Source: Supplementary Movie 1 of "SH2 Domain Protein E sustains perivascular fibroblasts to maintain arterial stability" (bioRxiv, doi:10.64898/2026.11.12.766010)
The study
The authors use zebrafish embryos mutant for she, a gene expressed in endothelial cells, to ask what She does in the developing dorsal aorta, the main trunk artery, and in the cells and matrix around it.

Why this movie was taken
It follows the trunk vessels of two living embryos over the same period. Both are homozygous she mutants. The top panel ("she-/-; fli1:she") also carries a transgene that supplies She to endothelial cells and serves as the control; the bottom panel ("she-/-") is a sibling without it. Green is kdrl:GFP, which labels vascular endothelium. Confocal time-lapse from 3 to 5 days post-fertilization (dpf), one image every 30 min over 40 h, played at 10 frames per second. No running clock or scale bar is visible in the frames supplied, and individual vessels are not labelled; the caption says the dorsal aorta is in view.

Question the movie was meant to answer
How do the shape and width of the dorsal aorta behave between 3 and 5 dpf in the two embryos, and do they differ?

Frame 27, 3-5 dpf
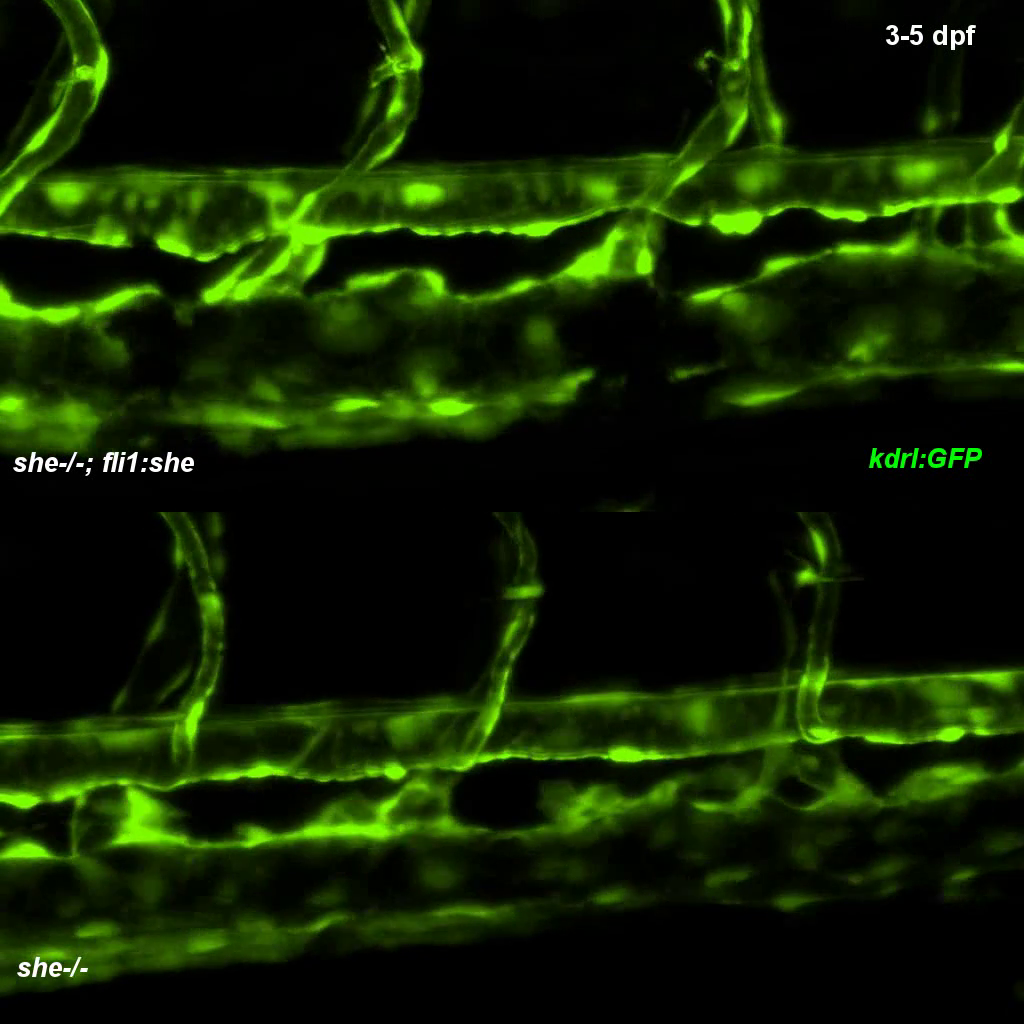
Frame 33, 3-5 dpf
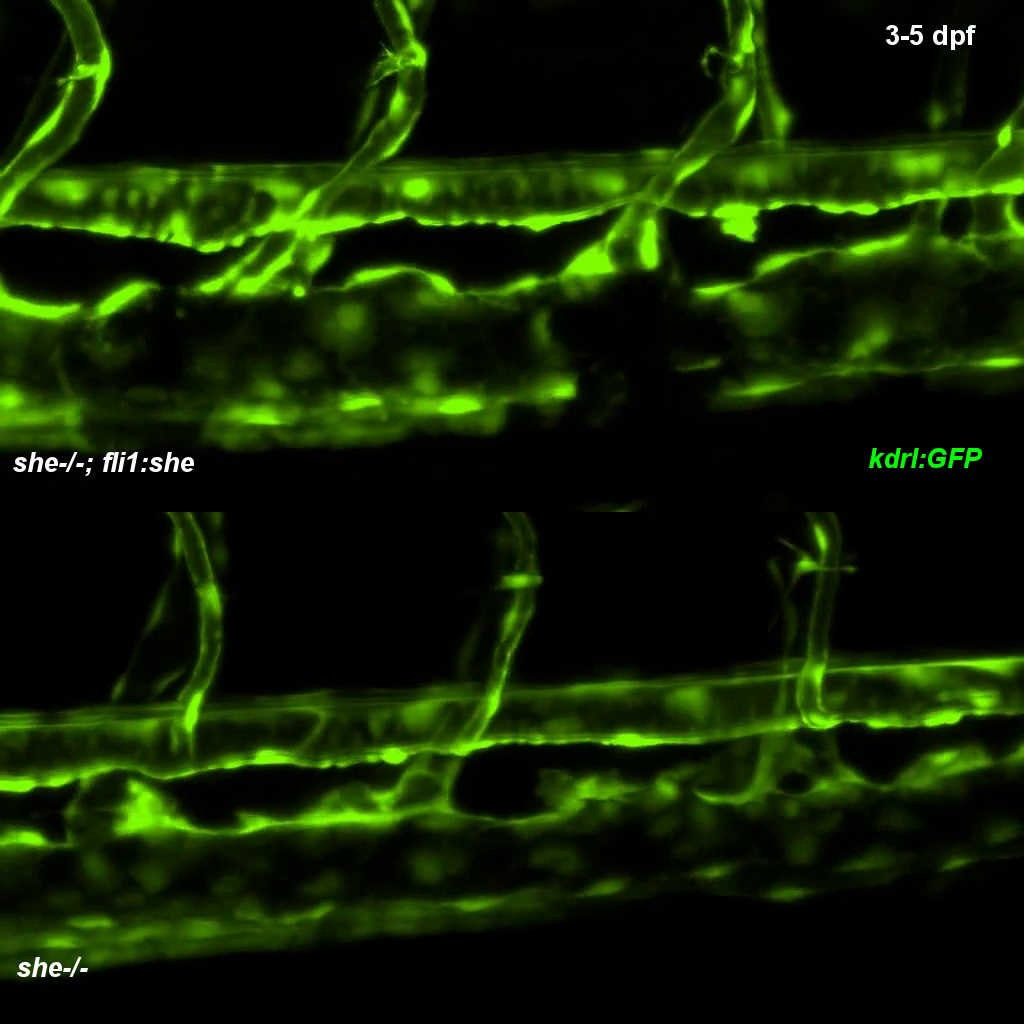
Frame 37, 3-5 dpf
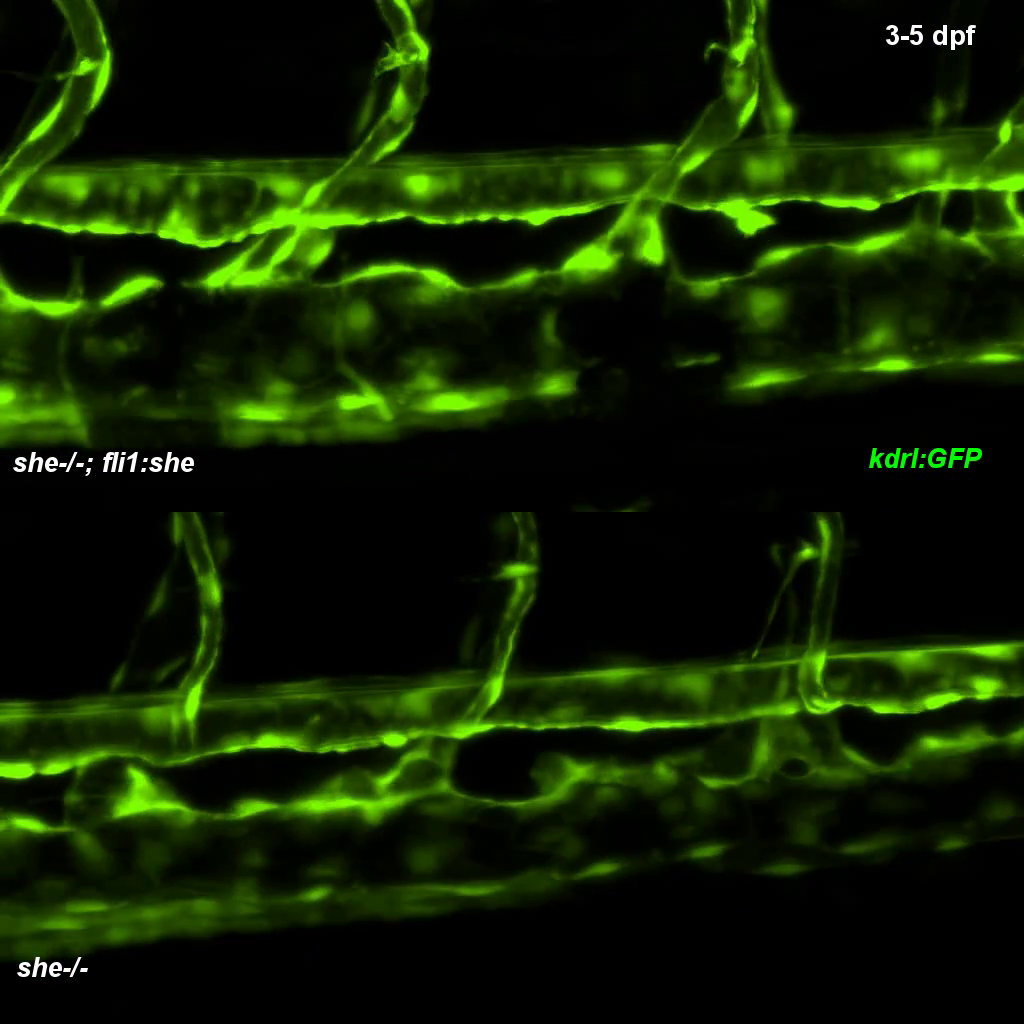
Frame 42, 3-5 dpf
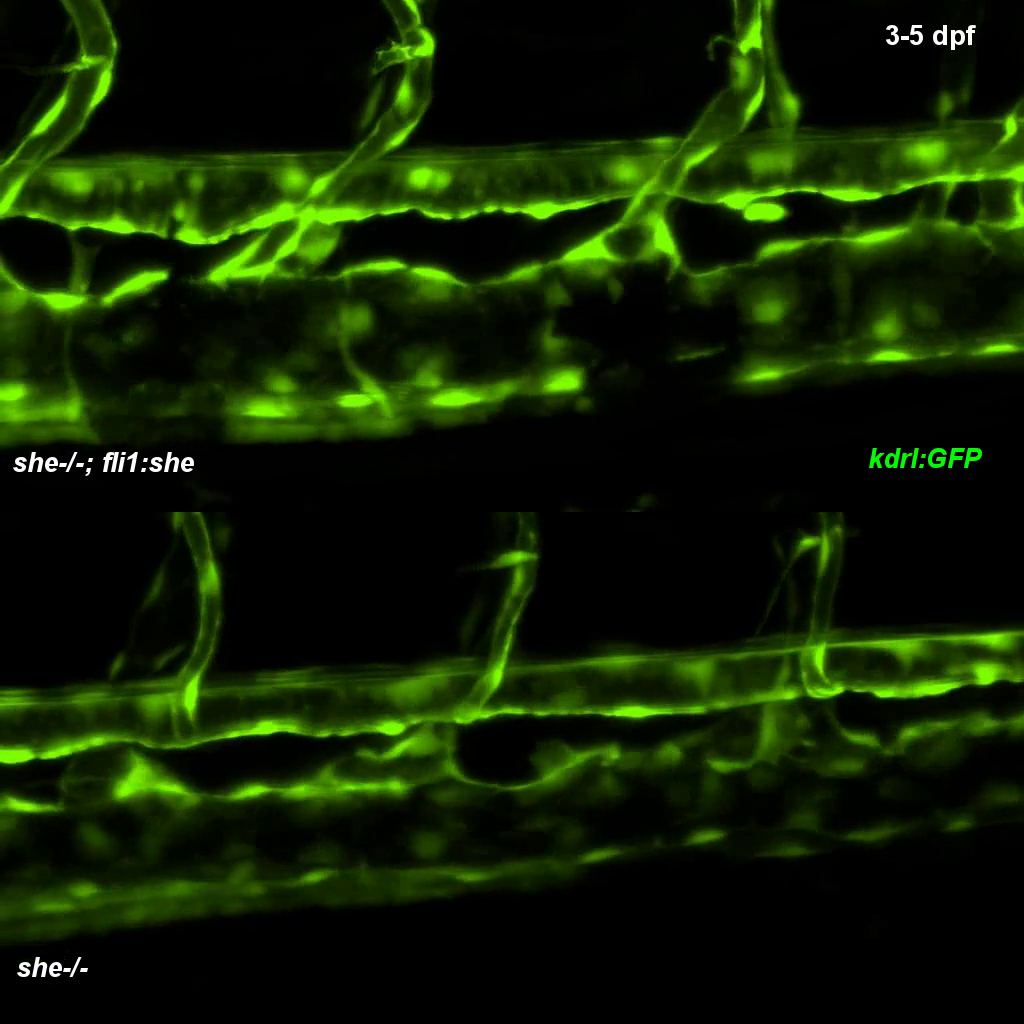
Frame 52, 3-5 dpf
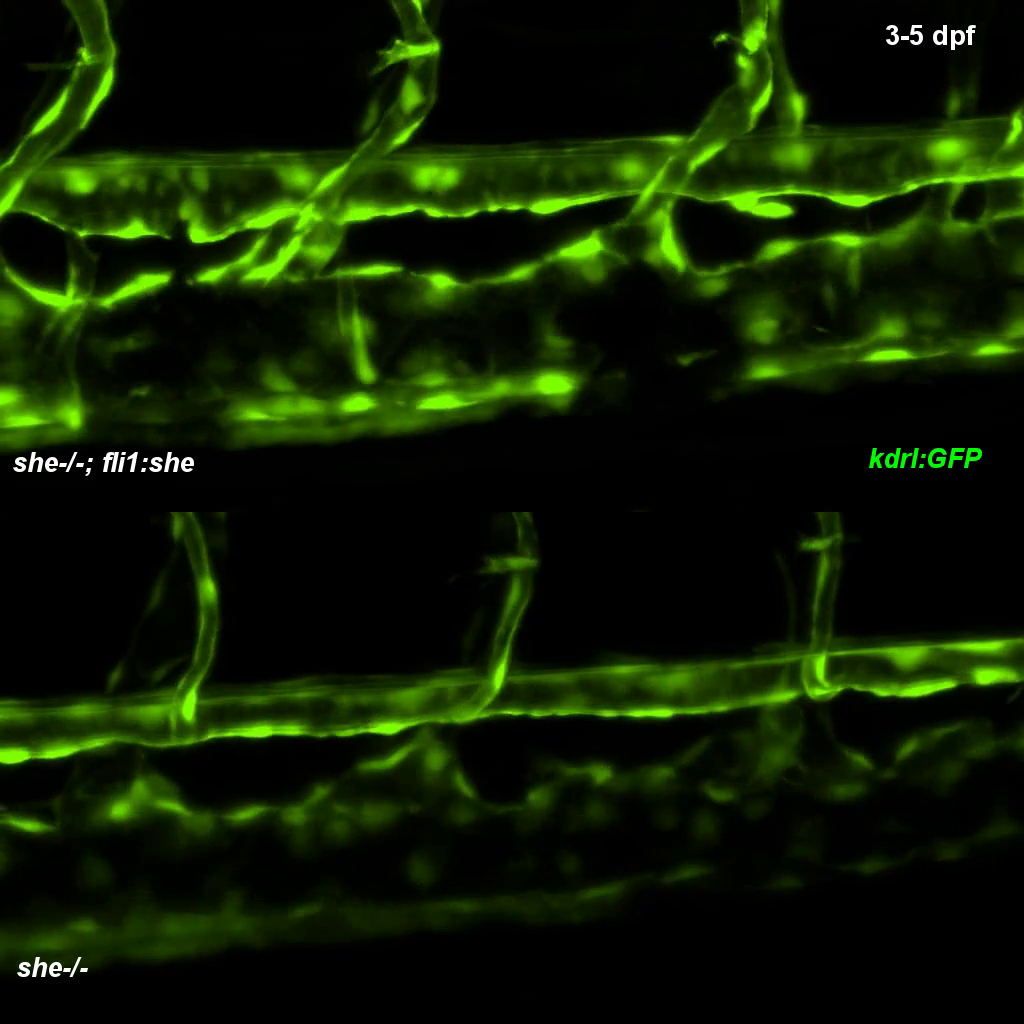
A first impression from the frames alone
A floor cell lobes out, swings, reattaches and ends as a separate shape-changing oval that stays nearby. Seen: the cell thickens, hangs as a lobe, rejoins the floor at least once, then repeatedly lengthens and rounds up below an unbroken floor, beside a second attached bump. Established: blood-forming cells emerge this way, but the process culminates near 48 h. Inference: this may be late emergence with an unusually long, reversible detachment and little departure. Other candidates are an abluminal endothelial cell, a lymphatic cell or a mural-like cell still using kdrl.

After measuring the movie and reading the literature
A cell drops from aorta floor and lingers
In one 3-5 day zebrafish embryo, part of a bright bulge on the underside of the main artery hangs down for hours, becomes a separate oval cell and is still changing shape just beneath the vessel at the end, resembling the way blood-forming cells leave the artery about a day or two earlier.

This is one event in one rescued embryo. The tests that would settle it (a blood-progenitor marker, z-stacks or photoconversion, and time-lapse of wild-type siblings) cannot be run on these files.

The first reader saw something real. The underside of the aorta just past the third visible segmental vessel carries a bright bulge. At frames 2-8 it is two neighbouring lumps, which merge by frames 10-14 and thicken. Between frames 29 and 31 the bulge drops from 21 to 36 px below the floor line. It hangs as a ragged lobe for about 5 h, its tip moving back and forth. At frames 40-41 it throws out a tapering process, and by frame 42 it is an oval tucked against a bump that stays on the floor.

The claimed re-attachment is not shown. Between frames 42 and 57 the valley between oval and bump comes and goes (0.7-1.0 of the peak), but both are saturated and a few pixels apart, so touching, overlap and fusion look alike. From frame 64 the valley never exceeds 0.43 and is usually near 0.2, and in 17 of 17 frames a dark gap separates the oval from the floor. Late dimming makes gaps easier to see, so separation may be earlier. For the last 8 h the cell changes shape: its aspect ratio, 2.4-5.1, varies more than in two references, although length variation alone does not separate it from one of them. It stays within a narrow stretch.

The most economical reading is endothelial-to-hematopoietic transition. The nearest paper opened shows floor cells bending down over a mean 6.5 h, exiting after a further mean 5.5 h with large spread, extending protrusions, holding on by a foot and then crawling (PMC6105311). Lodging next to the floor is also published (PMC11136496). What remains new is age, nominally 86-104 hpf against 48-72 hpf, and a long stay beside a neighbour. My not finding a later film is weak evidence.

Lymphatic identity is disfavoured because the oval matches its floor neighbour in kdrl:GFP, while thin cells beneath the aorta in Figure 7A-B show mCherry with little GFP. A non-blood endothelial cell, or a cell at another depth, remains possible.

The passages searched and Figures 1, 3, 6 and 7 do not report the event. Movie 2 lasts 10 s and cannot test repetition. Probably a known process seen late; nothing here shows a role for She.

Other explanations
1. Non-blood endothelial cell extruded from, or crawling outside, the floor, or an abortive ventral arterial sprout: about 17%. For: other strands form or remodel between aorta and vein in this embryo, and the oval extends processes. Against: no visible lumen, base or persistent branch by frame 64.

2. A separate cell at another depth that never belonged to the floor: about 13%. For: the mass is two-lumped at frames 2-8 and there is no depth information. Against: the lobe is continuous with the floor mass for 5 h, though saturation weakens this.

3. Lymphatic (thoracic duct) cell: about 7%. For: right place, age and orientation. Against: the oval is as bright as its floor neighbour in kdrl:GFP, whereas thin cells under the aorta in Fig 7A-B show mCherry with little GFP (calling them lymphatic is my inference).

4. Mural or stromal cell: about 3%. Pdgfrb-positive stromal cells fill this space, but in Fig 3 they are not seen in the kdrl channel.

Within any of these, bump and oval could be daughters of a division; mitosis during EHT is published (PMC6105311). Two lumps at frames 2-8 make neighbours simpler.

Death is unlikely: stable area, no fragments, continued shape change over 17 frames.

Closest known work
NEAREST: PMC6105311 (opened, passages), zebrafish EHT filmed from 48 to 72 hpf. Same: kdrl:eGFP floor cell bends down, extends protrusions for hours, keeps a narrow foot, exits to the sub-aortic space and moves like an amoeba; very variable duration; mitosis during EHT. Left as new: only the later age and the long stay beside an attached neighbour, in 1 cell of unproven identity.

PMC11136496 (opened, passages): two emergence types, one ovoid; emerged cells remain in close contact with the floor at 48 hpf; sub-aortic hematopoietic cells carry myb. Differs: stage. It makes lingering unsurprising.

PMC8049872 (opened, passages): kdrl:eGFP time-lapse 35-48 hpf; abortive EHT with disintegration in pten mutants. Differs: the cell here persists.

PMC11986847 (abstract opening only, not opened): emerged precursors can reside in the underlying vascular niche or pass through the vein.

PMC8085226, PMC13020419, PMC10495111 (search results only, not opened): related mechanics and alternative cell sources.

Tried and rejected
Automatic tracking of the oval with a free seed merged it with bump and floor at frames 42-62; replaced by hand-placed seeds for frames 42-63 and saddle measurement. Lobe depth after frame 39 was discarded because the flank reference failed. The red display channel, tried to see inside the saturated mass, is clipped too. A possible cup-shaped lumen appears as an enclosed hole in 1 of 12 frames (frame 16) and is not used. Division was not preferred because two lumps existed beforehand. Length CV failed to separate the oval from the reference nucleus (0.118 against 0.123); aspect ratio and visible protrusions carry the shape claim.

